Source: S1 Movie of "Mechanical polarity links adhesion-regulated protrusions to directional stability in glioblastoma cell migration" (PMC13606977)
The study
The authors film cells of GDC40, a line established from a glioblastoma patient, on glass coated with fibronectin or laminin. They measure the cell body's speed and turning angle and the number, maximum length and lifetime of protrusions, and compare these with a mathematical model of migration.

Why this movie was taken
It is the example of a real cell on fibronectin; a companion movie shows laminin, and two others show simulations. Cells were seeded sparsely in a uniformly coated 96-well plate and kept at 37 °C in an IncuCyte ZOOM with a 20x objective. Images are phase contrast, with no fluorescent marker; no drug or genetic change is described. There is a single panel, with a printed 0–100 µm scale bar at top left. Images were taken every 2 min for up to 48 h; the movie has 320 frames but no clock, and the paper does not say which part of the recording it covers. In the analysis, protrusions are local outward extensions of the cell contour, including angular corners.

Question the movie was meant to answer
How does a GDC40 cell move on fibronectin, and what do its protrusions do over time?

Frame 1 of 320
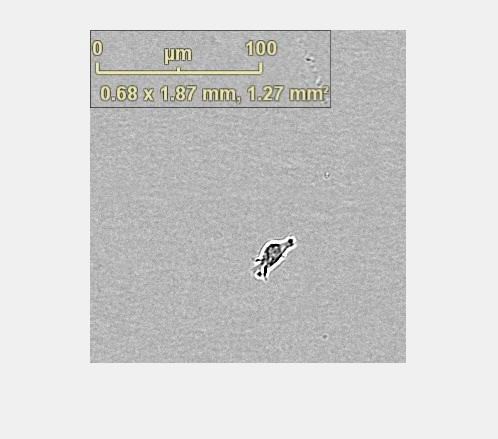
A single patient-derived glioblastoma cell, with no neighbour in view, sits on fibronectin, so whatever direction it takes must come mostly from its own cytoskeleton. In cells of this kind, integrins such as α5β1 bind fibronectin and link it through adhesion complexes to actin. Actin polymerisation, driven by Rac and Arp2/3, pushes protrusions outward; those that adhere can bear tension, while myosin II contracts the body and pulls weakly held ends free. Several protrusions can therefore compete in a tug-of-war, and the body moves when one side wins. The coating is uniform, so no built-in gradient should pick the winner. The experiment asks how the number, length and lifetime of protrusions relate to the body's speed and turning.

At the start the cell is already attached and elongated, about 35 µm from tip to tip, but its compact body and strong phase halo suggest it is still fairly thick rather than flatly spread. One end tapers into a single stout process with a dense, knob-like tip; the opposite end splits into several short, thin projections. The cell thus has an axis, but a still frame cannot say which end leads: the forked end could be exploring, or could be retraction fibres left at a rear.

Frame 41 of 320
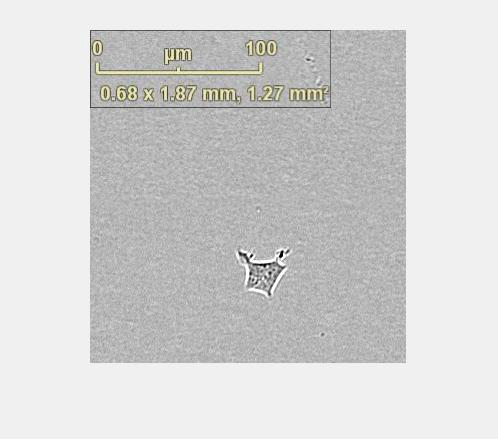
The cell has traded its two-ended axis for a flatter, many-cornered shape in which several adhesions compete. Early on, the knobbed process thins to a taper while the forked end keeps changing, so that end looks more like active exploration than passive retraction fibres. Both ends then carry short projections, before the cell draws in to a compact spindle, probably as myosin contraction outpaces adhesion.

It soon respreads: the body enlarges and becomes paler in phase, suggesting thinning, and its edges curve inward between corners, as expected when contractile cortex is strung between anchored points. One corner grows a branched, dark-tipped protrusion, but this is reduced to a plain corner as two others extend on the opposite side.

The body travels about 15 µm in the first hour, in 2 min frames, and covers much of it just as the cell becomes multipolar and the branched protrusion extends the same way. It then comes back by 3–6 µm in the last 16 min, as that protrusion is lost and the new pair grows behind it. Having several corners therefore does not by itself halt this cell. The side that is currently protruding probably sets the pull.

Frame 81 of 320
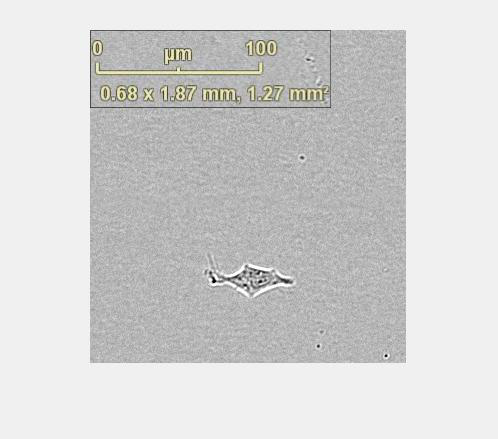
The cell spends most of this interval testing directions rather than travelling, and ends by committing to a new axis. The pair of protrusions flagged earlier is gone within about 15 min, and the return toward it goes only a few micrometres further. A hair-like probe on a neighbouring flank is meanwhile replaced along its path by a dark-tipped process within 4 min. The opposite corners then let go within 2 min, leaving a smooth, rounded edge, and the body ends roughly 7 µm toward the probed flank, a brief front-rear polarity.

It then nearly stalls for about an hour, although its protrusions keep turning over: a forked one facing away from the lost pair shrinks to a corner, and several thin, filopodium-like ones appear later. Protrusive activity alone therefore does not move this cell; roughly balanced pulls may hold it.

Finally, two opposed processes stretch it to about 55 µm, while the other anchors remain only as corners. The longer process fills in near the line of another hair-like probe within about 8 min, and ends in a dense knob with a new hair-like extension, probably an exploring tip. Neither end has yet won.

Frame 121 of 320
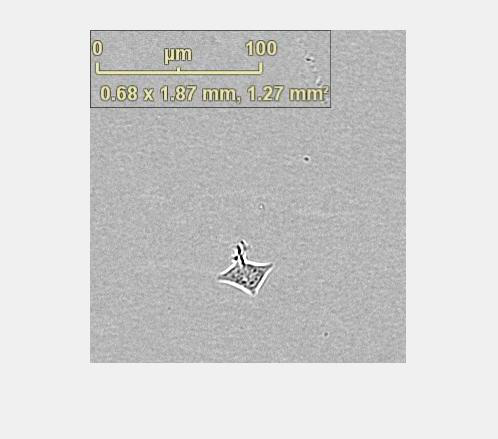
The cell abandons the stretched axis, so my earlier "committing to a new axis" was too strong: neither process wins. The hair-like extension is lost within about 15 min. The shorter process then gives way first, withdrawing about 10 µm, while the longer one holds and retracts mostly later. Because they shorten in turn, the body ends only about 5 µm toward the longer process, and the cell is about 35 µm across again. Staggered release probably reflects unequal adhesion, with myosin pulling in whichever end yields.

One lateral corner stays within about 3 µm of its place throughout, probably a durable adhesion that helps stall the cell. The opposite flank loses its corners and becomes a straight, dark edge, perhaps under tension, before resuming protrusion. There, activity shifts from mid-edge to a corner, then into a branched process about 13 µm long, pointing away from the anchored corner. The body has not yet followed it. Short-lived probes over a longer-lived anchor again give little travel.

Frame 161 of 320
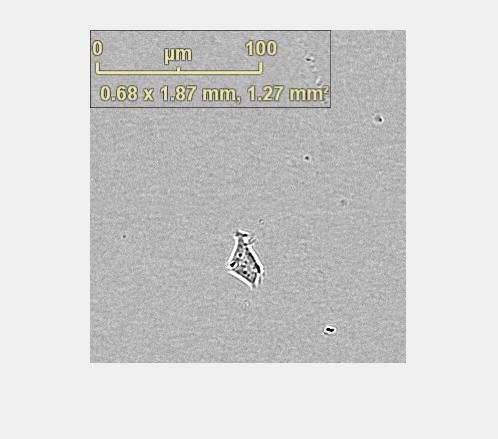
The cell probes one flank repeatedly, contracts, probes again, and finally lets its body follow a protrusion. The branched process is gone within about 15 min as activity shifts to the neighbouring corner, stretching the cell to about 40 µm. Both ends of that axis then draw in by 8–10 µm. Meanwhile, between about 22 and 36 min, a hair-like probe and then knobbed and branched projections regrow on the flank of the lost process, and the body shifts about 5 µm that way. They collapse to a single corner within 2 min, and the body gives most of that back. By 40 min the cell is a compact diamond, probably because myosin contraction has outpaced weak adhesion.

About 15 min later it bursts into thin projections, mostly on the side of the old axis. These fade to a single process, then a corner, while the corner opposite the long-lived anchor extends about 9 µm into a broad, dark-tipped process. In the last 12 min the body again moves a few micrometres toward it, for a net of about 7 µm.

The anchor moves only about 4 µm, mostly at the end, so it may be starting to yield. Thus the body moves in the lost process's direction, but behind a later protrusion: the flank's bias may outlive individual probes.

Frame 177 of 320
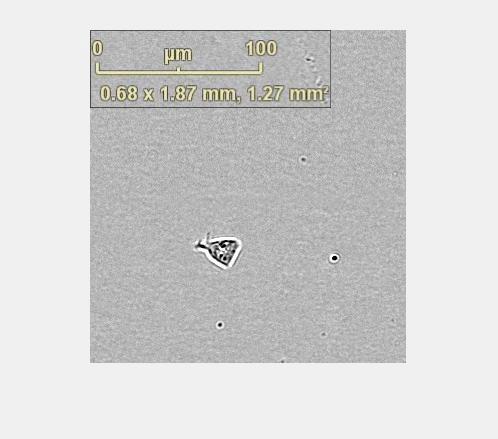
The cell makes its clearest migratory step so far, by turning toward a new protrusion and letting go behind. The broad, dark-tipped process that seemed to be winning narrows to a plain corner within about 6 min, while thin projections fan out from a neighbouring flank and merge or thicken into a branched process. This weakens my suggestion that the earlier flank's bias persists.

The long-lived anchor still holds at first, drawn into a taper, then gives way within about 6 min, and the trailing end withdraws by at least 10 µm. The body shifts about 15 µm in roughly 22 min, mostly around and after that release. Tension built between the new front and the anchor was probably what myosin turned into travel once the anchor failed; adhesion turnover could also have triggered it.

A short-lived side process then collapses, and travel nearly stops for 10 min. The cell ends compact, with one branched process opposite a smooth, blunt edge: polarised, but not advancing.

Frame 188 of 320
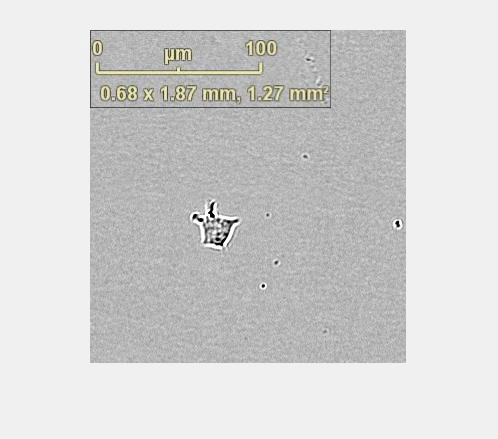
The cell veers by about 45° from its last step and travels again, carried by a side of the body that stays active while its individual protrusions come and go. The branched process that defined the last axis shrinks to a plain corner within 4 min, so that polarity did not set the next direction. A new branched process about 12 µm long replaces it on a neighbouring flank, then is itself remodelled to a corner as a hair-like probe leaves the next corner. Within 4 min a stout, dark-tipped process lies along that probe's path. A curved side process is gone within 4 min.

The body follows this changing front by about 14 µm in 22 min. The corner opposite holds within about 5 µm for 18 min, is drawn to a point, then withdraws about 7 µm, mostly in the last 2 min, leaving a blunt rear. That again fits myosin tension pulling against an adhesion until it yields, although here the body advances before release. Protrusions clustered on one side probably reinforce rather than cancel each other, which revives the idea of a flank bias outliving single probes.

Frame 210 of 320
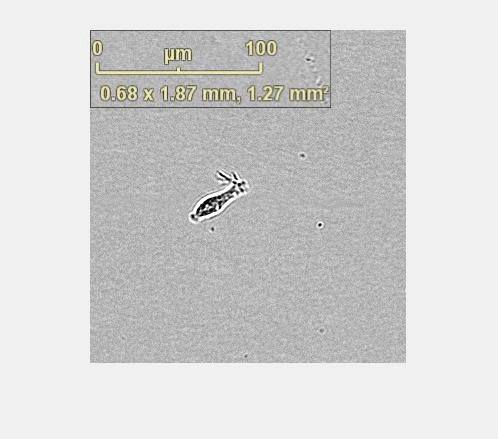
The cell moves in two bursts of roughly 8 and 15 µm, separated by about 25 min of probing, and the second shows a protrusion leading and the body following once the rear lets go. In the first 8 min it loses corners on one side and shrinks toward the other, so this step may owe more to release and contraction than to its new thin, curved process.

That process then shortens to a corner, while probes fan along its flank and later along the blunt rear. These projections vanish with little travel. The same corner then re-extends about 20 µm within 6 min, and its tip splays into a fan.

The body at first only stretches behind it. One rear corner, fixed within about 4 µm for about 40 min, gives way in the last 2 min, and in that same step the body springs into the neck, covering more than half of the second burst. The front process probably stored tension that rear release turned into travel. A former front corner holds and becomes the tail. Front and rear are therefore probably set by the current balance of protrusion and adhesion, not a fixed polarity, although re-extension suggests some local memory.

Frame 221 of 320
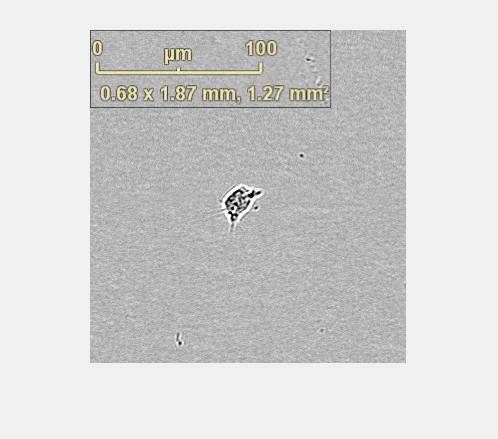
The cell completes the step it had begun: the front keeps pulling the body forward while the tail holds, then the tail lets go. The leading fan swings to the other side of the tip within 4 min, splits into two opposed processes, then fills in to a broad, ragged front. The body moves about 5–7 µm behind it in the first 8–12 min, so remodelling the front need not stop travel when its protrusions stay at one end.

The former front corner, now the tail, stays within about 4 µm for 20 min. It thins as the cell reaches about 42 µm and briefly forks, then withdraws about 15 µm between one frame and the next, 2 min apart. The body gains only about 4 µm as it does, so most of this tail's length is taken up by rounding. Fine threads at the new rear point toward its old site, probably retraction fibres from a rear peeled off under myosin tension.

Just before release, a flank grows thin projections, then a knob that becomes a corner in the same place. It may be a new adhesion, so the cell ends compact but with a second direction available.

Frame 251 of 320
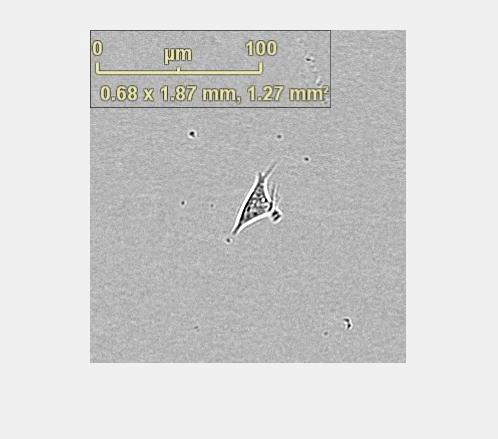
The cell holds one axis for about 40 min, then turns onto its flank. It first stays compact with probes at several corners. Between about 10 and 20 min, one corner grows a knob-tipped process about 16 µm long, stretching the cell to about 40 µm. That tip stays within about 4 µm for the next 30 min, probably as a firm adhesion, while the blunt opposite end keeps probing and finally narrows to a taper. The body shifts only about 10 µm toward the tip, as expected if opposed pulls nearly balance.

Beside the tip, thin projections become one hair-like probe about 16 µm long. Within 2–4 min a stout, dark-tipped process fills its path and reaches within about 3 µm of where it ended, and a pale, broad front soon spans the gap to the tip. The probe may therefore have guided adhesion and actin infilling. The gain is brief: the new corner and front are gone within about 10 min, and the old tip then shoots out about 13 µm and retracts within 4 min.

In the last 8 min one flank pushes out a dark-tipped corner, and the body moves about 7 µm that way while the tapered tail still holds. Clearly, a durable axis does not fix the travel direction.

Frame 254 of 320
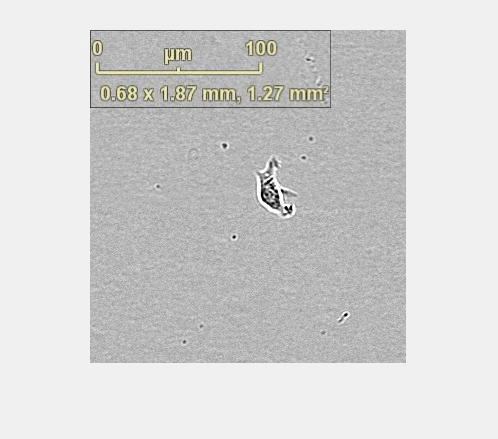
The cell's tail gives way, and stored tension turns into a sudden step. In the first 2 min the taper withdraws about 20 µm into a smooth, rounded rear, and the body jumps about 8 µm, then shifts only about 3 µm more over the next 4 min. Such a brief burst fits elastic recoil plus myosin contraction after rear adhesions fail, rather than steady pull by the front. The step points between the long-held tip and the flank corner, so the old axis still contributed, probably because both anchors were pulling.

The old tip survives as a corner while a branched process grows beside it and partly fills in, giving a ragged projection. The flank corner changes every 2 min, from fanned spikes to a thin, beaded process to a dark knob, with a separate spike mid-flank. These two active sites now sit at opposite ends of the cell. Their pulls may partly cancel, although slower motion is also expected simply because the recoil is spent.

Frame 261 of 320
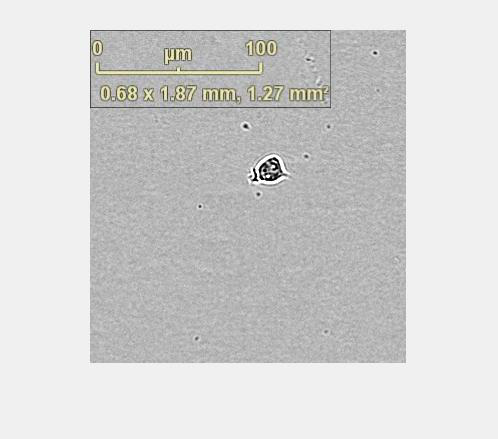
The cell travels steadily toward one of its two opposed ends as the other slowly gives way. The body moves about 14 µm in 14 min, at roughly 1 µm/min throughout. More than half of this comes while the knobbed end is only dulling to a corner and retreating gradually. That end shrinks by about 10 µm within 2–4 min late in the interval, without clearly changing the pace. My idea that the two pulls were cancelling is therefore only partly supported: a slipping rear may have been enough. The old tip stays within about 3 µm until then, probably still adherent and bearing the pull.

Protrusive activity meanwhile switches sides. The flank spike branches, breaks into fine projections and is nearly gone within 6 min, just as probes sprout from the opposite edge, the smooth former rear. These branch, fan out and condense to a dark knob, yet the body does not follow them; some late threads may be retraction fibres.

The cell ends compact with a stronger halo, so probably thicker, and the old tip has rounded off. Contraction has outpaced adhesion again, leaving the knob and an opposite spike as the remaining projections.

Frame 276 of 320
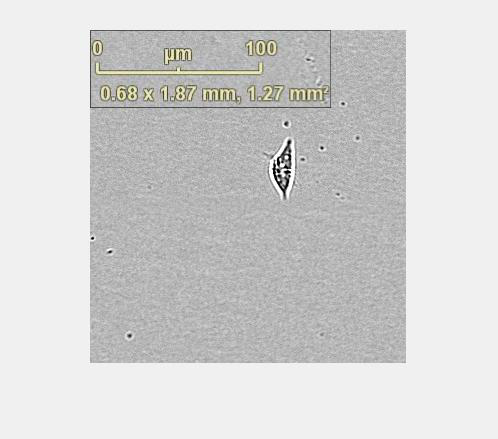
The cell swaps its axis twice in 30 min yet nets only about 9 µm, because its anchors take turns holding and failing. The old knob is nearly gone within 4 min, while the opposite spike lengthens into a thin process of about 11 µm beside a rounded body. That process is lost within the next 2 min, and the cell is briefly almost round with hardly any projections. By 10 min it is stretched to about 43 µm on a roughly perpendicular axis, with a branched process at one end and a thin one at the other.

A hair-like probe then leaves the flank near the branched end. It lengthens and swings within 2 min as a corner fills in at its base, and by 4 min a dark knob caps that corner, about 10 µm short of the probe's furthest reach. Here the probe shares a site with the later adhesion, but did not mark its end point. Meanwhile the thin tail withdraws about 10 µm and a neighbouring corner replaces it.

The paler, three-cornered cell probably spreads thinner, but the probe-derived corner gives way, leaving a faint thread, probably a retraction fibre. The body moves about 7 µm away from that corner in the last 10 min. The branched end, held within about 5 µm for 20 min, and the newer opposite corner now define a 35 µm spindle.

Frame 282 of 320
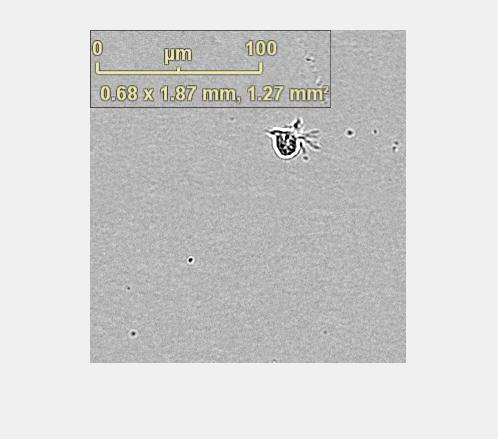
The cell turns its spindle into a front and a tail, then steps forward when the tail fails. Within 2 min, branched projections sprout near the faint thread on its flank. I called that a retraction fibre, but it may have been a probe, or a fibre guiding regrowth. Activity spreads across this end: a branched process reaches well ahead, shorter spikes flank it, and the area between partly fills in, probably by Arp2/3-driven actin assembly between probes.

The opposite tip stays within about 3 µm for 8 min while the cell stretches to about 45 µm and the tail thins, so tension was probably building. The body creeps about 10 µm forward in 10 min, then about 8 µm in the last 2 min as the tail withdraws roughly 20 µm into a rounded rear. This repeats the earlier sudden release, again fitting recoil plus myosin contraction. Spikes now fan from one side of the front, offering a possible turn.

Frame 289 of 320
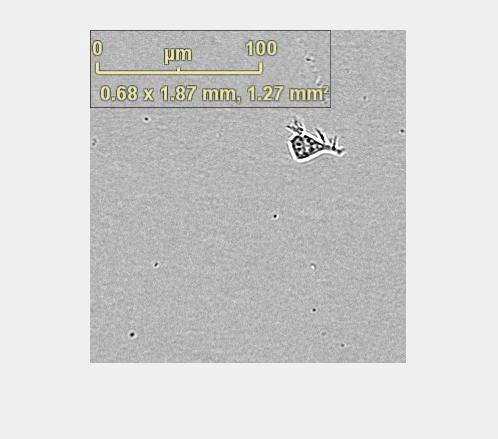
The cell takes the turn its side-facing spikes offered: the body moves about 10 µm toward them in 14 min, roughly at right angles to its last step. The spikes do not persist individually. They condense to a dark knob within 2 min and, 4 min later, give way to a bent, thin process about 18 µm long, so again the active side outlasts its probes. The process then becomes a neck with a knobbed, spiky tip that stays within about 5 µm, probably because it has adhered.

The former rear is not inert. It sprouts a branched probe, then several spikes, which reduce to a corner held within about 3 µm for the last 8 min, probably a new anchor. The corner opposite the neck also holds, stretching the cell to about 45 µm, then withdraws about 6 µm in the last 2 min. The body advances only about 2 µm at that release, perhaps because the newer anchor still resists. Meanwhile the old leading flank sprouts branched projections, so another direction is being tested.

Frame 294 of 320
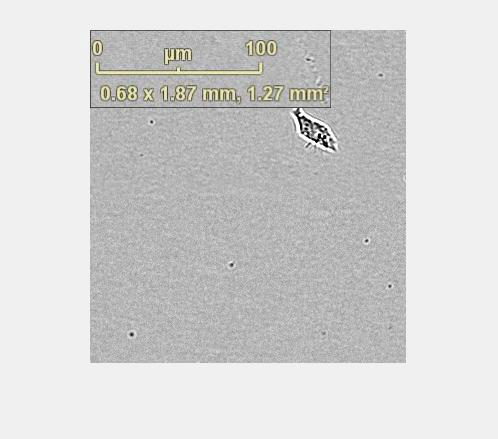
The cell carries out the turn that the old leading flank was testing: its body moves about 10 µm in 10 min, first toward the knobbed neck, then toward a new process. The branched projections there resolve within 2 min into one straight process at least 14 µm long (the scale overlay may hide its tip). It then thickens, and the body tapers into it, suggesting that it adhered and carried traction.

The former-rear corner I called a new anchor holds within about 3 µm for another 6 min, then withdraws by roughly 12 µm over 4 min. This supports my idea that it had been resisting. Because the body advances before and during this release, front traction probably contributes alongside myosin contraction. Thin threads left on that flank may be retraction fibres or new probes.

The neck broadens into a corner that holds within about 3 µm for the last 6 min, while the knobbed projections beside it are lost. It is now the opposite end of a spindle at least 35 µm long, and so probably the next tail.

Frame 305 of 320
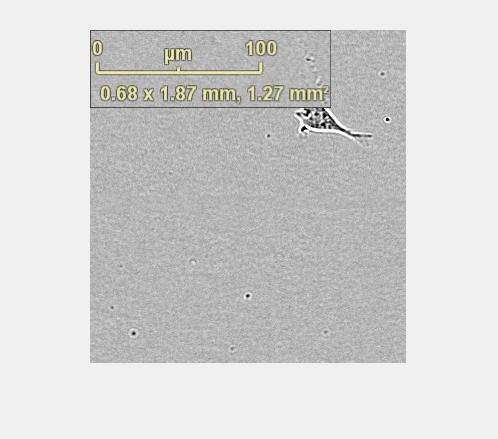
The cell stays nearly in place for most of this interval, held between opposing sites, then loses its predicted tail. Within 4 min the threads on its former-rear flank are gone without growing, so retraction fibres or brief probes fit better than a new front. On the opposite flank a branched process appears, condenses to a knobbed one by 8 min, shrinks by about 10 µm by 14 min, then regrows from the same place. Its tip advances about 13 µm in the last 4 min, giving a thin, forked process about 20 µm long. Local memory of a protrusion site, perhaps retained adhesion or actin regulators, could explain this.

The tail corner holds within about 4 µm for 14 min, then yields and is absorbed by the end, as the lower body edge draws back several micrometres. That fits contraction after adhesion failure, though the overlay hides the far end, so total travel is uncertain. Probes at the other end condense to a dark knob, leaving pulls opposed again.

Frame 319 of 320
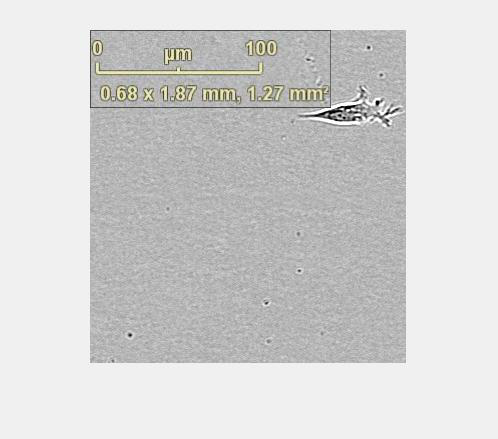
The re-grown process wins, and the cell body flows into it. Within 4 min it lengthens and bends, reaching about 40 µm along its path, while the opposite end sends out a thin side probe that has become a corner 6 min later. The body barely advances in these first 10 min, as expected if the pulls oppose each other.

The body then advances roughly 20 µm in the remaining 18 min, at just over 1 µm/min. Early in this run the opposite end's corners and knob condense to a taper and lose about 8 µm, so a partial rear release accompanies the start of travel. The front site stays in use while its tip changes from bend to knob, cross-branches, a hook and finally a broad fan, again outlasting its probes.

The tail tip then holds within about 3 µm for the last 10 min, with the cell near 60 µm long, while the body keeps moving. Unlike the sudden steps, this advance continues without the final tail failing, so front traction is probably the main driver, with partial rear release helping. Tension probably remains stored in the tail.

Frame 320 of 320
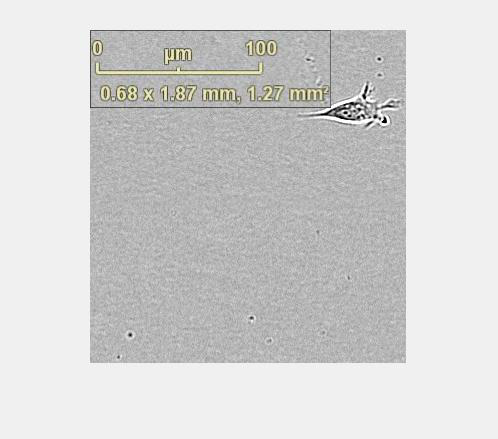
The cell body keeps drawing into its front while the tail stays attached. In the last 2 min the back of the body moves about 5 µm forward and its centre only about 3 µm. The tail tip stays within about 1 µm, so the thin tail lengthens from roughly 11 to 18 µm and probably still carries tension. The leading tip gains no ground, so the body is catching up with adhesions already in place. That fits myosin contraction pulling against a front that is already anchored, rather than fresh extension.

The front also divides. One arm of the fan remains as a forked process, while the other is replaced by a dark knob with a bright halo, probably a thickened, retracting tip, although debris on the cell is possible. A short spike lies beside it, and the side process becomes straighter and stouter, so another turn is possible.

The movie ends with the body mid-step: on fibronectin, this cell moves when one group of protrusions outpulls the others or an anchor fails.

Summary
The cell moves by a tug-of-war. Protrusions probe the fibronectin, some adhere, and the body travels when one side outpulls the others or an opposing anchor fails. Actin polymerisation and myosin contraction probably supply the forces, but neither is labelled here.

Assuming 2 min per frame, the movie lasts about 10.6 h. For the first 5.4 h (to frame 161) the cell mostly swaps axes among short-lived probes and a few longer-lived corners, moving back and forth, and ends only about 16 µm from its start. A long-held anchor then gives way, and from there to the end the body covers about 115 µm net, in bursts separated by pauses and sharp turns. Some steps are sudden: at frames 209–210 and 281–282 the body springs forward by about 8 µm or more in 2 min as a rear corner or tail lets go, and at 8.3–8.4 h it jumps about 8 µm as the tail withdraws about 20 µm. The last advance (10.1–10.6 h) is steadier: after a partial rear release, the body flows into its front while the tail still holds and thins.

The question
The movie answers the question partly. This cell moves in intermittent steps with frequent turns, ending about 100 µm from its start. Its protrusions branch, condense to knobs or corners, and often vanish within 4–15 min, while some anchors last 20 min or far longer. Probing with little net travel (frames 41–161), steps at anchor or tail failure (frames 161–177, 204–210, 251–254, 276–282) and front-led advance (frames 305–320) show that protrusive activity alone does not set speed; the balance and placement of adhering sites probably does. One cell cannot give typical values, a laminin comparison or a test of the model, and forces and adhesions were inferred from shape.

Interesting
1. The cell switches from slow wandering to sustained travel at about 5.4 h: displacement over 20 min averages about 4 µm before and about 10 µm after. Its net heading then stays similar across frames 177, 251, 289 and 320, despite sharp turns between them. Shuffling its own late turns rarely gives so large a net displacement (about 2% of trials or fewer), so chance is unlikely but not excluded for one track. A slow polarity memory or a change in adhesion could explain it; the cause is unknown. Test by comparing many tracks with a persistent random walk and imaging Rac activity.

2. Protrusion sites outlast individual protrusions, with regrowth from the same place (frames 121–139, 188–210 and 294–305). Retained adhesions or actin regulators could mark the site. I am moderately confident of the pattern, although some flank biases failed. Test with labelled paxillin and actin, and by locally photoactivating Rac.

3. Hair-like probes may guide later protrusions and adhesions: stout processes or corners filled in along or near a probe's path within 2–8 min in four cases (frames 43–45, 77–82, 183–185 and 241–243). Others faded (frames 81–86 and 263–264), and one corner formed only at a probe's base (269–271). In fibroblasts, places where filopodia first adhere often direct later adhesions, and their adhesions on fibronectin mature when lamellipodia advance and retract around them (PMC4167701). Confidence is low to moderate, without adhesion markers. Test with faster imaging of labelled paxillin, and by inhibiting formins or fascin.

